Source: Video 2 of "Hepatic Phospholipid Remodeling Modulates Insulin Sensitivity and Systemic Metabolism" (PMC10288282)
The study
The authors delete Lpcat3, an enzyme that puts polyunsaturated fatty acids into membrane phosphatidylcholine, in mouse liver, and test what this does to insulin signalling and metabolism. The liver knockout is called LKO.

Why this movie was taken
It is the control (floxed, Lpcat3 intact) recording, to be compared with LKO hepatocytes. Primary hepatocytes from chow-fed mice were plated on collagen-coated coverslips and given Cy3-labelled insulin (5 nM); imaging began immediately. The caption mentions no liposome treatment. Magenta is taken to be Cy3-insulin. TIRF microscopy (100x objective) lights only the cell surface touching the coverslip, where labelled molecules appear as diffraction-limited spots. Single panel. The printed clock runs from 0 to 199 s; the methods give 2000 frames at 50 ms integration, so the exact frame interval is unclear. The scale bar length is not stated.

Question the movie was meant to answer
How does the Cy3-insulin signal at the surface of control hepatocytes behave over the recording, and if it changes, when and where?

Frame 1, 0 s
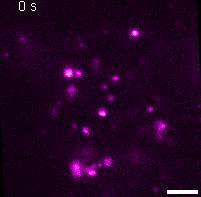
Hepatocytes take up insulin straight from portal blood through insulin receptors in the plasma membrane. Binding switches on the receptor's tyrosine kinase, which signals to the IRS-AKT pathway, and in other work occupied receptors cluster and enter the cell, largely through clathrin-coated pits, into endosomes where insulin is released and much of it degraded. Lpcat3 supplies polyunsaturated phosphatidylcholine, which influences membrane fluidity and bending, so its loss could alter receptor clustering or entry. This control, with Lpcat3 intact, shows how insulin behaves on a normal membrane.

At clock zero the hepatocyte's adherent surface already carries Cy3-insulin, so some binding came before the first frame. The insulin is concentrated in about a dozen clear spots and several fainter ones, with little signal between them. Their brightness varies widely, so the brightest probably hold many insulin molecules, as receptor clusters or coated pits would. The broader, merged patches could be neighbouring clusters or early endosomes just under the membrane, and the faint blurred spots may sit deeper in the evanescent field. Insulin stuck to the collagen would look similar, and no receptor or membrane marker separates these options. A single frame cannot show whether insulin is arriving, staying or being internalised.

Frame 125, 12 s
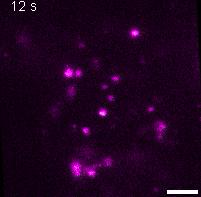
The hepatocyte holds its bound insulin almost still over these 12 seconds. Every bright Cy3-insulin spot keeps its place, none clearly vanishes, and no new bright one appears, so there is no visible net loading of the surface and no clear internalisation of a whole cluster. Single receptors free to diffuse would usually wander noticeably in this time, so the insulin is probably held in anchored clusters or coated pits, or stuck to the collagen. The stillness argues against fast-moving endosomes but not against docked ones. Coated pits at the surface of other cells last about a minute on average [PMC2731173], so this interval is too short to rule out uptake.

Small changes already run in both directions. The soft patch below the bright pair loses nearly a third of its signal, the end of the merged group about 15%, and a few of the faintest spots fade, while the sharpest spots hold. Meanwhile one of the weaker spots of the central chain, just above its brightest member, gains about 15%. Insulin moving deeper or dissociating, bleaching or a small focus shift could explain the dimming, but uniform bleaching would not make a spot gain.

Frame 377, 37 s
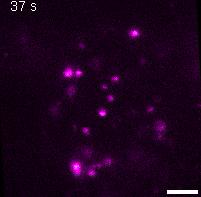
The hepatocyte is slowly losing Cy3-insulin signal from part of its adherent surface, while most clusters stay anchored. The loss is uneven: the double patch at one side falls by about 40%, and its small neighbouring spot, the spot ending the central chain nearest the merged group, and the outer end and middle member of that group each fall by about a quarter to a third. A few of the faintest spots lose about 40%, yet the brightest clusters hold. The fading now includes compact spots, so it is not limited to the soft patches, as the earlier note suggested.

No bright cluster drops out suddenly or travels away, so whole-cluster internalisation is still not evident. Gradual dimming could mean that insulin is dissociating, that receptors are leaving a few at a time, or that pits are slowly moving inward. Bleaching could contribute too, and display saturation could hide losses in the brightest clusters.

The smaller member of the bright pair gains a little, about 13%. A diffuse patch beside the merged group becomes slightly more compact, perhaps a local rearrangement of endosomes or clusters near the membrane. The faint link between two of the group's members only dips and returns to its starting level. No bright new cluster forms, so net insulin loading is not apparent.

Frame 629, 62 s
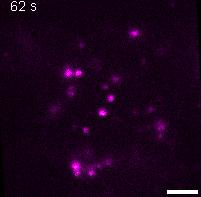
The hepatocyte keeps losing Cy3-insulin from selected sites while one central cluster gains strongly. The soft spot at the end of the chain farthest from the merged group and the isolated spot beside the double patch dim mostly within the first several seconds. The bright isolated cluster beyond the bright pair loses about a third and the outer end of the merged group about a quarter, both gradually. Meanwhile the central cluster next to the brightest chain member grows by more than half, mostly after about 50 s.

Two losses are abrupt. The diffuse patch beside the merged group drops by about 40% within half a second at 59 s, and the largest cluster drops at about 62 s, leaving two unequal parts. The cluster is therefore probably several neighbouring receptor assemblies. The diffuse patch behaves as one unit, perhaps a shallow endosome moving out of the evanescent field, although release or bleaching of a few dyes could look the same.

A gain beside losses rules out uniform bleaching as the whole explanation. Receptors may be gathering at the central cluster, or membrane there may be settling closer to the glass. No cluster travels away and no departing vesicle is seen, so uptake remains unproven. The compaction noted in the diffuse patch ends with its sudden loss.

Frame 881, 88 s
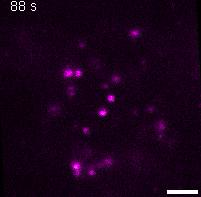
The hepatocyte still holds most of its Cy3-insulin in fixed clusters, with clear changes in the merged group and a continuing gain at the central cluster. The smaller part of the largest cluster fades further by about 71 s and stays dim while the larger part holds. That supports separate assemblies losing insulin at their own pace.

The middle member also weakens from about 71 s, with a slight return at the end. Meanwhile the outer end, which had been fading, recovers by about a quarter and becomes more distinct. Its loss was therefore at least partly reversible, which bleaching or simple dissociation would not explain. Probably the membrane or shallow endosomes there shift in depth within the evanescent field, or a little insulin is redistributed locally. No spot is seen crossing between members, so transfer is a guess.

The central cluster strengthens by a further 15% or so and is now about as bright as its neighbour below, which holds. Its gain is therefore not fed by a visible loss next door. Elsewhere, the isolated cluster beyond the bright pair and the pair's smaller member each dim by about 15%. No whole cluster disappears, so endocytosis remains unproven.

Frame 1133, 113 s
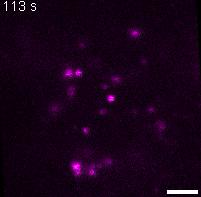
The hepatocyte now abruptly loses most of the Cy3-insulin at one bright central cluster, the first bright cluster to lose most of its signal at once. The lower of the two neighbouring bright clusters dips slightly at about 96 s, then drops by half within half a second at 97 s and stays dim through 113 s. Its close neighbour holds and even gains about 10%, so a general focus shift or uniform bleaching cannot explain it.

A coated pit that pinches off and carries its insulin inward would give a local, lasting loss, making this a good candidate for internalisation. The remnant, lying slightly to the side of the brighter neighbour, may be a separate small cluster or insulin left behind; in other cells pits can persist after pinching off a vesicle [PMC3062526]. However, no vesicle is seen leaving, and so sudden a drop is also what release or stepwise bleaching of a few dyes would give.

Elsewhere, the outer end of the merged group fades again, so its recovery was temporary, and the double patch weakens. In contrast, the smaller part of the largest cluster regains about 20%, so its earlier loss was also partly reversible. No new bright cluster replaces the loss.

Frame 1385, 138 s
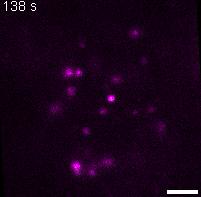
The hepatocyte continues to lose Cy3-insulin unevenly from its adherent surface, with no second loss of a whole bright cluster but two smaller abrupt drops. The smaller part of the largest cluster falls by about a quarter at 128 s, cancelling its recovery, while the larger part holds. A small faint spot above the bright central cluster loses more than half its signal at 135 s and stays nearly gone at 138 s. Meanwhile the cluster that dropped at 97 s stays a faint remnant, now for about 40 s, so a brief shift in depth is unlikely there. Pinching off, release from the receptor and bleaching of a few dyes still fit all three.

The isolated cluster beyond the bright pair fades by nearly half, the middle member of the merged group by about a third, and the spot ending the central chain nearest that group starts to dim at about 132 s.

Some sites gain. The soft patch below the bright pair, dim since early on, brightens by about a third, and the outer end of the merged group strengthens again from about 128 s. These returns favour shallow endosomes or membrane moving back toward the glass, or local redistribution, although no insulin is seen crossing between members. Loss still outweighs gain.

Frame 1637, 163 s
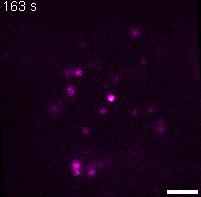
The hepatocyte abruptly loses about half of the Cy3-insulin from one member of the bright pair, the second such loss of a bright cluster. That member had already been fading; it drops within half a second at 144 s and keeps weakening to 163 s, while its close neighbour holds. A focus shift across the cell is therefore unlikely. A pit pinching off and moving inward would fit, as would release or bleaching of a few dyes; no departing vesicle is seen.

The outer end of the merged group also collapses to a weak haze within about a second at 151 s, cancelling its second recovery, and does not return. Movement in depth or local redistribution remains plausible there, but this time it behaves like the other abrupt losses. In the largest cluster, the smaller part brightens only slightly from about 151 s as the larger part dims.

The soft patch below the bright pair keeps gaining, by about a fifth, just beside the member that lost its insulin. Its rise began before that loss, so it is not simply receiving the lost insulin. The soft patch above the bright central cluster fades by half, but that cluster stays anchored and bright. The spot ending the central chain weakens further.

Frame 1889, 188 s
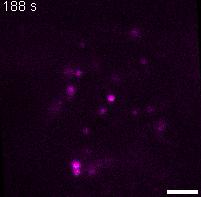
The hepatocyte loses part of its Cy3-insulin abruptly at three more sites within about three seconds. The surviving member of the bright pair drops by about a third at 169 s and the bright central cluster by nearly a fifth at the same moment; the middle member of the merged group follows at 172 s, losing about 40%. All stay below their former level at 188 s. The first two are well apart and drop together, but intervening spots are unchanged and the largest cluster is rising, so one focus shift across the cell is unlikely. The coincidence may be chance. Coated pits pinching off would fit, but the losses are partial and compact spots stay in place, so release or bleaching of a few dyes fits equally well. No vesicle is seen leaving.

Both parts of the largest cluster strengthen by about a quarter, beginning at about 165 s and mostly complete by 172 s. The rise starts before its middle neighbour drops, so it is not fed by that loss. Membrane there may be settling closer to the glass, or insulin may be gathering locally.

The bright central cluster had been the main site of gain, and this is its first clear loss. The soft patch below the bright pair holds its gain, while the haze beside it fades. Losses and gains therefore continue side by side.

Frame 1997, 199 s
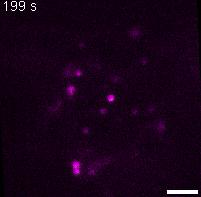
The hepatocyte ends the recording still holding Cy3-insulin in a few anchored clusters, with no further abrupt loss in these last 11 seconds. The bright central cluster and the largest cluster persist. The latter's two parts are now more nearly equal, because the larger part dims slightly while the smaller part's recovery has lasted more than 20 s. The sites that dropped between 169 and 172 s remain below their earlier level, which makes a brief shift in depth less likely for them. The haze from the middle member of the merged group toward its outer end only fluctuates, so it gives no evidence of transfer.

Over the whole recording, this control surface loses more than half of its insulin signal, unevenly: slow fading from the first seconds, then abrupt local losses from about 59 s and loss of whole bright clusters from 97 s. Gains partly offset this: the central cluster ends nearly twice as bright as it began, the patch below the bright pair recovers most of its early loss, and the largest cluster holds. Staggered uptake through coated pits would fit the losses, but dissociation and bleaching remain possible. Whether Lpcat3 matters for this behaviour depends on the LKO comparison, and a clathrin or endosome marker would help identify the sites.

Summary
Insulin binds receptors in the hepatocyte membrane and activates signalling; in other work, occupied receptors then enter hepatocytes mainly through coated pits [PMC8268289]. At 0 s this control hepatocyte already carries Cy3-insulin in bright clusters at its adherent surface. The clusters barely move for 199 s, so they are probably anchored or stuck. Fading starts within the first 20 s at soft patches and spreads to compact spots. Abrupt local losses follow, most completed within about half a second: the diffuse patch at 59 s, part of the largest cluster at 62 and 128 s, the lower central cluster at 97 s, a small faint spot at 135 s, one member of the bright pair at 144 s, the outer end of the merged group at 151 s, the pair's other member and the central cluster, both in part, at 169 s, and the middle member of the merged group at 172 s.

Some sites gain. The central cluster above the 97 s loss more than doubles by 163 s and still ends well above its start. The patch below the bright pair dims to less than half by about 100 s, then recovers most of its loss. Coated-pit uptake fits the losses, but release and bleaching remain possible.

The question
The movie answers this partly. It clearly shows that the control surface signal falls unevenly: more than half of the total is gone by 199 s, and most of the bright spots at 0 s are dim or nearly gone. Gradual fading is clear by 37 s at the double patch and nearby spots, and the abrupt losses come at different sites and times. The central cluster gains instead, and the largest cluster persists. The movie does not show why signal is lost. No vesicle is seen leaving, nothing marks pits or endosomes, and bleaching is uncontrolled. Spots also fade, some in sudden steps, in the companion control recording of labelled transferrin, so neither feature is specific to insulin. In the one LKO insulin recording, the mean spot signal halves at about 80 s against about 150 s here. That is one recording of each, with unknown display scaling, so it hints at a difference without establishing one.

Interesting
1. The central cluster gains insulin while many other sites lose it, mostly between 50 and 80 s, before its neighbour drops at 97 s, so it is not simply collecting that neighbour's insulin. A faint spot between it and the double patch also strengthens slowly, doubling by 163 s. Receptors may be recruited to selected sites, or a shallow endosome may move closer to the glass. The gains are fairly certain, their cause is not. Two-colour TIRF with tagged clathrin and an endosome marker would help.

2. After the 97 s loss, the remnant sits slightly to one side of the original cluster and persists to 199 s. It may be a neighbouring assembly unmasked by the loss, or what a pit leaves behind after releasing a vesicle, since in other cells pits can persist after scission [PMC3062526]. Confidence is moderate for the offset, low for the cause. Super-resolution imaging, with and without dynamin inhibition, would test it.

3. The largest cluster changes from a broad patch into two compact, similarly bright parts, and the smaller part loses, regains, loses and regains signal. Bleaching alone cannot return signal, so depth changes or local redistribution probably contribute, though saturation hides changes in the brightest part. Confidence is moderate for the shape, low for the cause. Raw intensities, insulin washout and a receptor-blocked control would separate receptor clusters from insulin stuck to collagen.

